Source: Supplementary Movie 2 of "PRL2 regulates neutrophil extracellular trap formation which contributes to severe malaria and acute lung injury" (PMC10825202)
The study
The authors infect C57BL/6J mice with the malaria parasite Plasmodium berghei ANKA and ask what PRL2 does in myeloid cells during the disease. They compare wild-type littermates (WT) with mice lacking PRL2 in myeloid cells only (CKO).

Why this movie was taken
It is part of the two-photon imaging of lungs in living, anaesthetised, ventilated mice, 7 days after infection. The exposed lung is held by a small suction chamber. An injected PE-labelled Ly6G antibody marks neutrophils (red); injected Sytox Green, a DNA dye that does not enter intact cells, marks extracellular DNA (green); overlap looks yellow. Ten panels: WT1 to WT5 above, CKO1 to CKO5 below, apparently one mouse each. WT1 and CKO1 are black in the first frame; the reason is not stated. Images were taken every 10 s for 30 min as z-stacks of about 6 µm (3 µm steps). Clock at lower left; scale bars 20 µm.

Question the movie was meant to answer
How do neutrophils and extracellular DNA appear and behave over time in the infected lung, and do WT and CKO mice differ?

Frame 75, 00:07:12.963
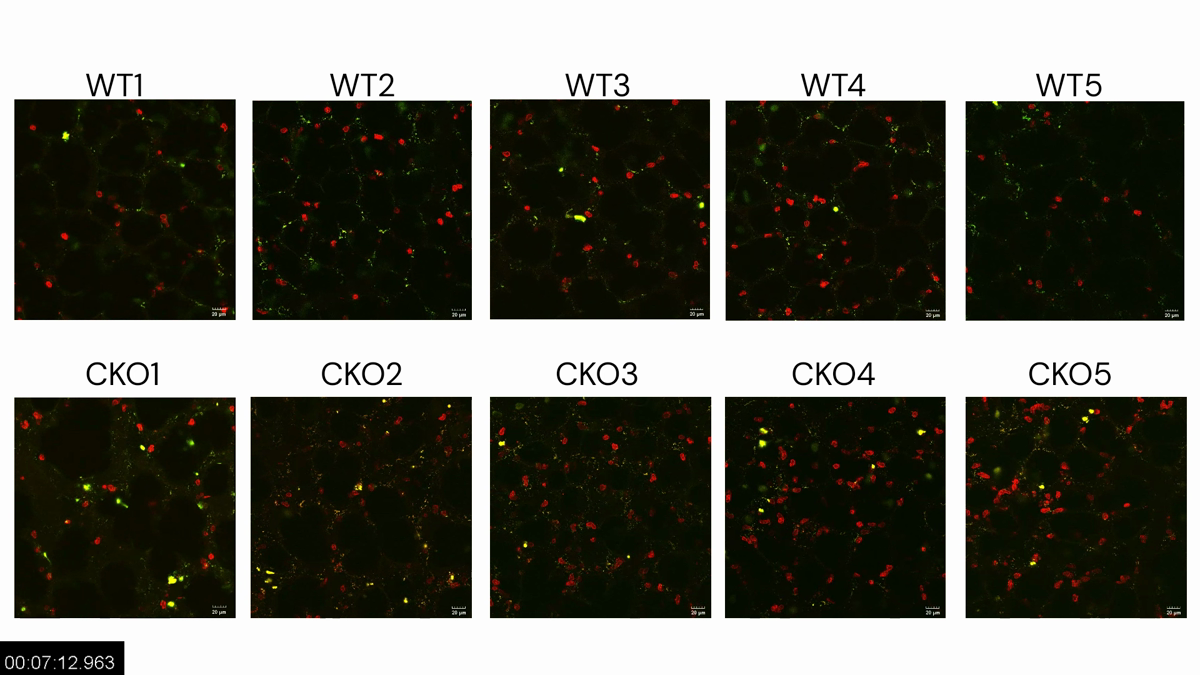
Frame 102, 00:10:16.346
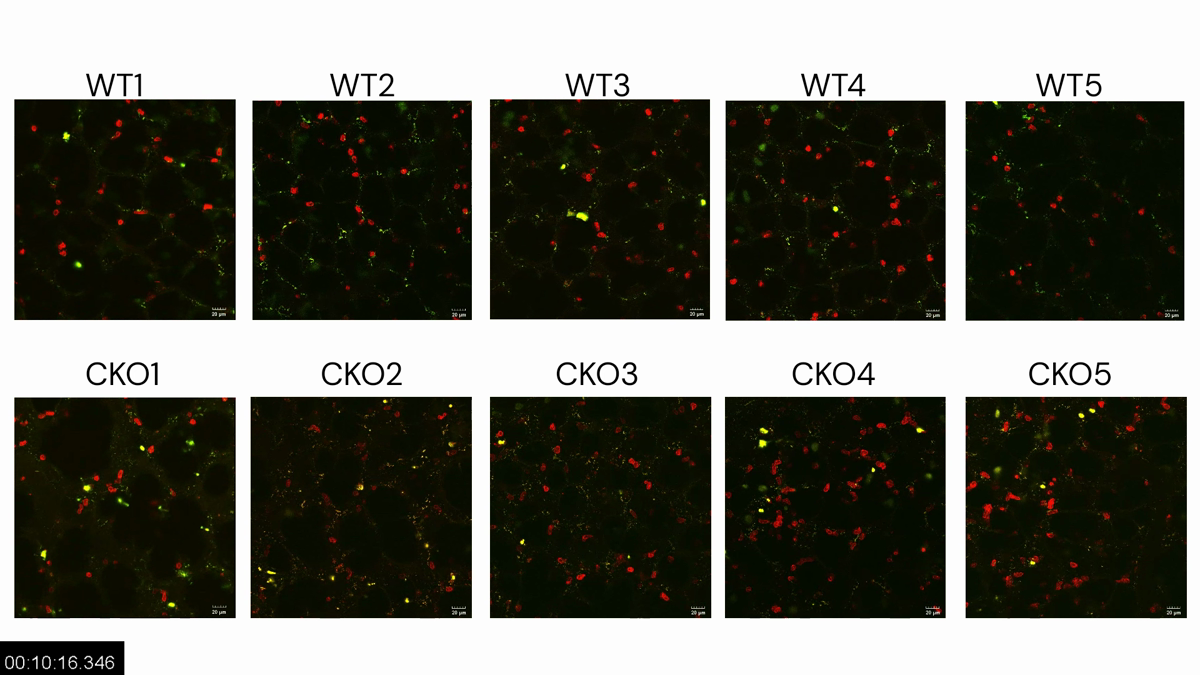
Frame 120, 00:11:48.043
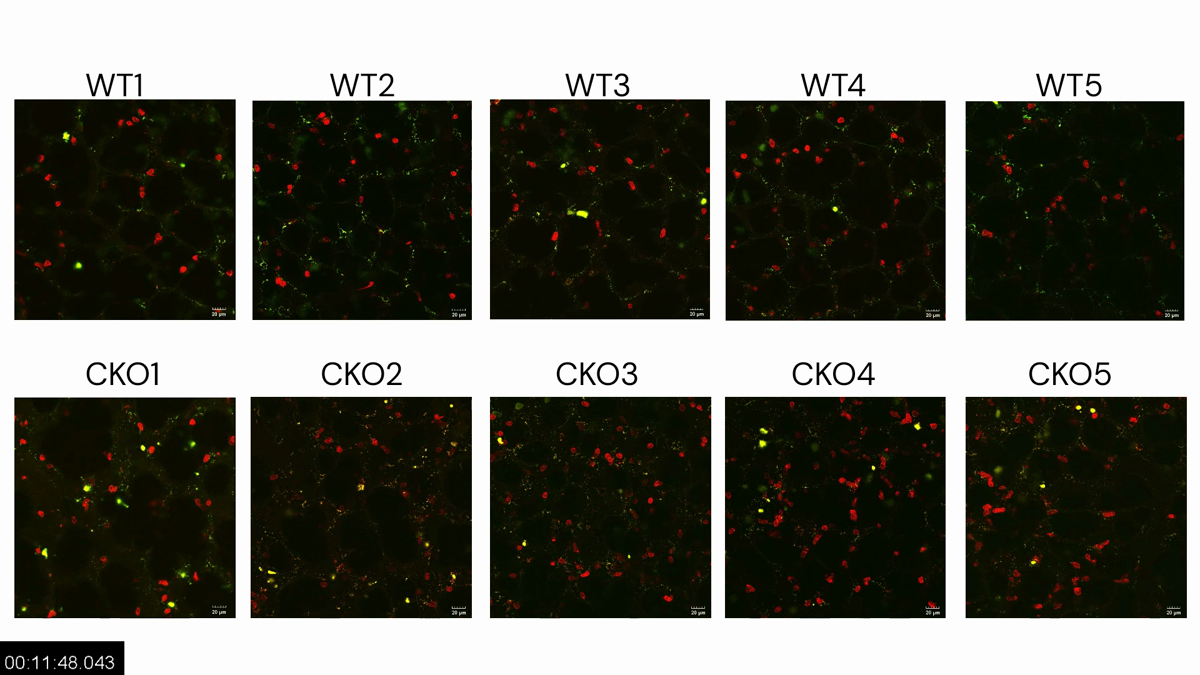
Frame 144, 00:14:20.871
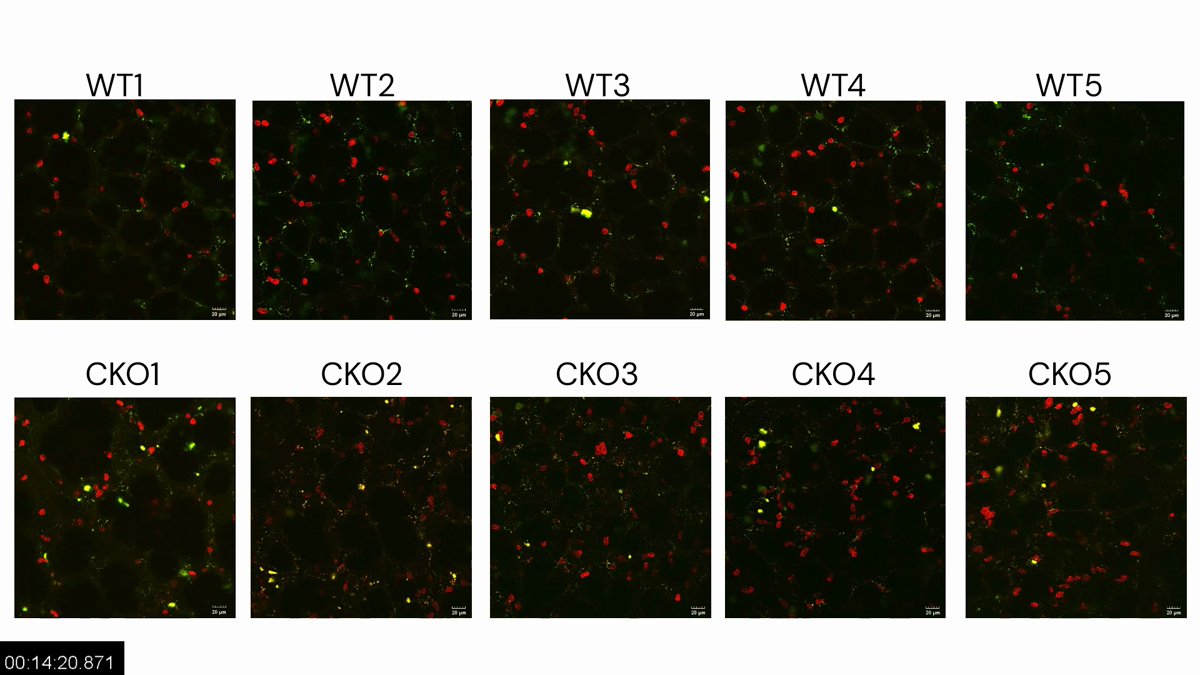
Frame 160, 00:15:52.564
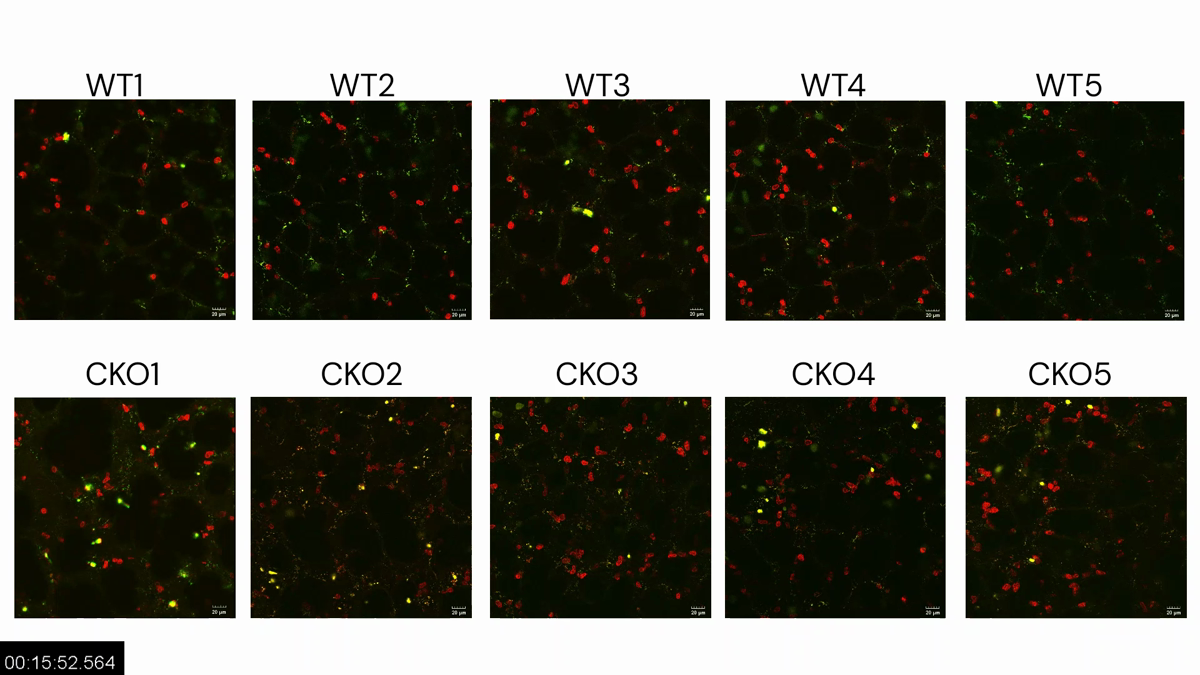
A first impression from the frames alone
A passing double-positive body leaves a lasting ragged Sytox patch on the capillary wall. Seen: a large double-positive body is present around frames 69-75, and by 77 a ragged, mainly Sytox-positive patch covers a junction that earlier carried puncta. The notes record it persisting and neutrophils passing without removing it. Inference: a damaged circulating cell or chromatin clump may smear DNA onto endothelium, so wall DNA need not come from a neutrophil that made a NET there. The change from double-positive to mainly Sytox suggests separation of the Ly6G-bearing part from the DNA.

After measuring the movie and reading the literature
One dead-cell clump, then a DNA-stained patch
Once, in one infected mouse lung, a broken clump stained for both neutrophil marker and extracellular DNA appeared for a single 10-second scan and was replaced by a ragged DNA-dye-positive patch that was still there, dimmer, about 22 minutes later.

Tests that would settle the cause could not be run: no raw planes, no vessel or histone label, no DNase. What follows is one event in one mouse.

The first reader saw something real. In CKO1, a septal junction that held only faint puncta for seven minutes gains a patch in one step and keeps it to the end. The timing needs correcting. A large double-positive body appears in a single acquisition, shown as frames 75-77, and is absent in frames 69-74. The ragged patch is first seen in frame 78.

The body has a large saturated part, a smaller part and loose granules. One scan later the large part is gone and the patch overlaps the smaller part's place. Patch green goes from 24.8 to 69-83 while nearby puncta stay at 30-33; the same mask moved elsewhere gives at most +8. Drift and repeated frames do not explain it. Neutrophils keep visiting at the same rate without removing it.

The meaning is less sure. The patch is greener than the body but keeps red, so separation of Ly6G from DNA is not shown. Arrival by flow is inferred from the body's sudden presence, already Sytox-bright. Other transient green objects were in the field, but similar numbers occur in frames without such an event. The patch dims to about half, yet other unsaturated objects in the panel overlap that range, so dimming may be bleaching or depth change.

Counts speak against a general process. Of 23 detections of transient double-positive bodies in 12 panels, one was followed by such a patch. In WT3 a large body lodged at a second site and left no residue, 11.8 before and 12.0 after. Conversely, a faint lasting green patch appears in WT1 with no bright body in the frames viewed, so patches can have other origins. Contact alone therefore does not smear DNA here; break-up of the body may be what mattered.

The paper counts double-positive cells and reports NETs in capillaries. Its five-minute stills miss the body; the 10 min tile shows an unmarked green spot at the patch's position. The paper reports more circulating NETs in knockout blood. Trapping of circulating NETs in lung capillaries was already proposed from excised septic lungs. What remains new is one filmed candidate sequence in a living lung. It is a caution when counting lung NETs as locally made, and says nothing about PRL2.

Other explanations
1. Depth shift or flattened remainder of the same body in a stack of about 6 um (about 20%). For: patch far dimmer; part of its later fading could be depth change. Against: granular, not smooth; puncta level. Needs raw planes.
2. Local lysis or NET release in the 10 s gap (about 12%). For: gap hides the start; ragged spread. Against: no neutrophil of that size on the spot in frames 70-74 and body already saturated in Sytox when first seen. The WT1 patch from about frame 241, beside a neutrophil and with no bright body in the frames viewed, shows that green patches can arise without a visible arriving body.
3. Non-neutrophil dying cell, phagocyte, platelet clump, or spectral spill giving false double label (about 10%). Bright yellow objects share R/G near 0.75.
4. Patch already present at another depth (about 3%). Against: sharp step with neighbours level.
5. Splice, compression, drift (<1%): duplicates identified, drift negligible at the event.

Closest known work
Nearest: PMC4221155 (opened; LPS sepsis mouse). Circulating cell-free NETs, fragmented or cotton-like, filmed in cecal venules and liver sinusoids; NETs seen in excised lung capillaries, where circulating ones 'appeared to be entrapped'. Same: blood-borne DNA lodging in lung. Left as new here: one filmed body-to-patch sequence in a living lung, in malaria.
PMC4389265 (opened): liver NETs anchored by VWF, histones persist after DNase; released by local neutrophils, liver.
PMC10897202 (opened): neutrophil vesicles depositing in NETs and on liver endothelium in real time; vesicles, not a DNA body.
PMC8632260 (opened): lung intravital extracellular histone/NETs in influenza; no arrival event in passages read.
PMC13419584 (opened): anuclear neutrophil cytoplasts in lung capillaries; no deposit in passages read.
PMC9190083, PMC9289271: opened, no matching event in passages read.

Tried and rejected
Errors found on re-checking: the scan in a check used wrong panel rows, and the WT3 residue values in a check used coordinates from it (site 2 read about 10.5 while the body was supposed to be there). Both are discarded; a check repeats them with the body located from pixels. 
Corrected scan for lasting new green areas >=40 px: 13 areas in 7 of 12 panels, recovering the event (73 px). On viewing, most are compact bodies moving or arriving; exceptions are the faint WT1 patch and the Movie 1 CKO granular patch. The earlier claim of no other lasting patch is withdrawn.
The claim that fading is specific to the patch is withdrawn: the bright static cell used as control is partly saturated, and unsaturated objects overlap the patch's ratio. The fitted 15 min half-life is not read as biology.
Complete Ly6G/DNA separation: not shown, patch keeps red. Clearance by neutrophils and changed traffic: not shown.

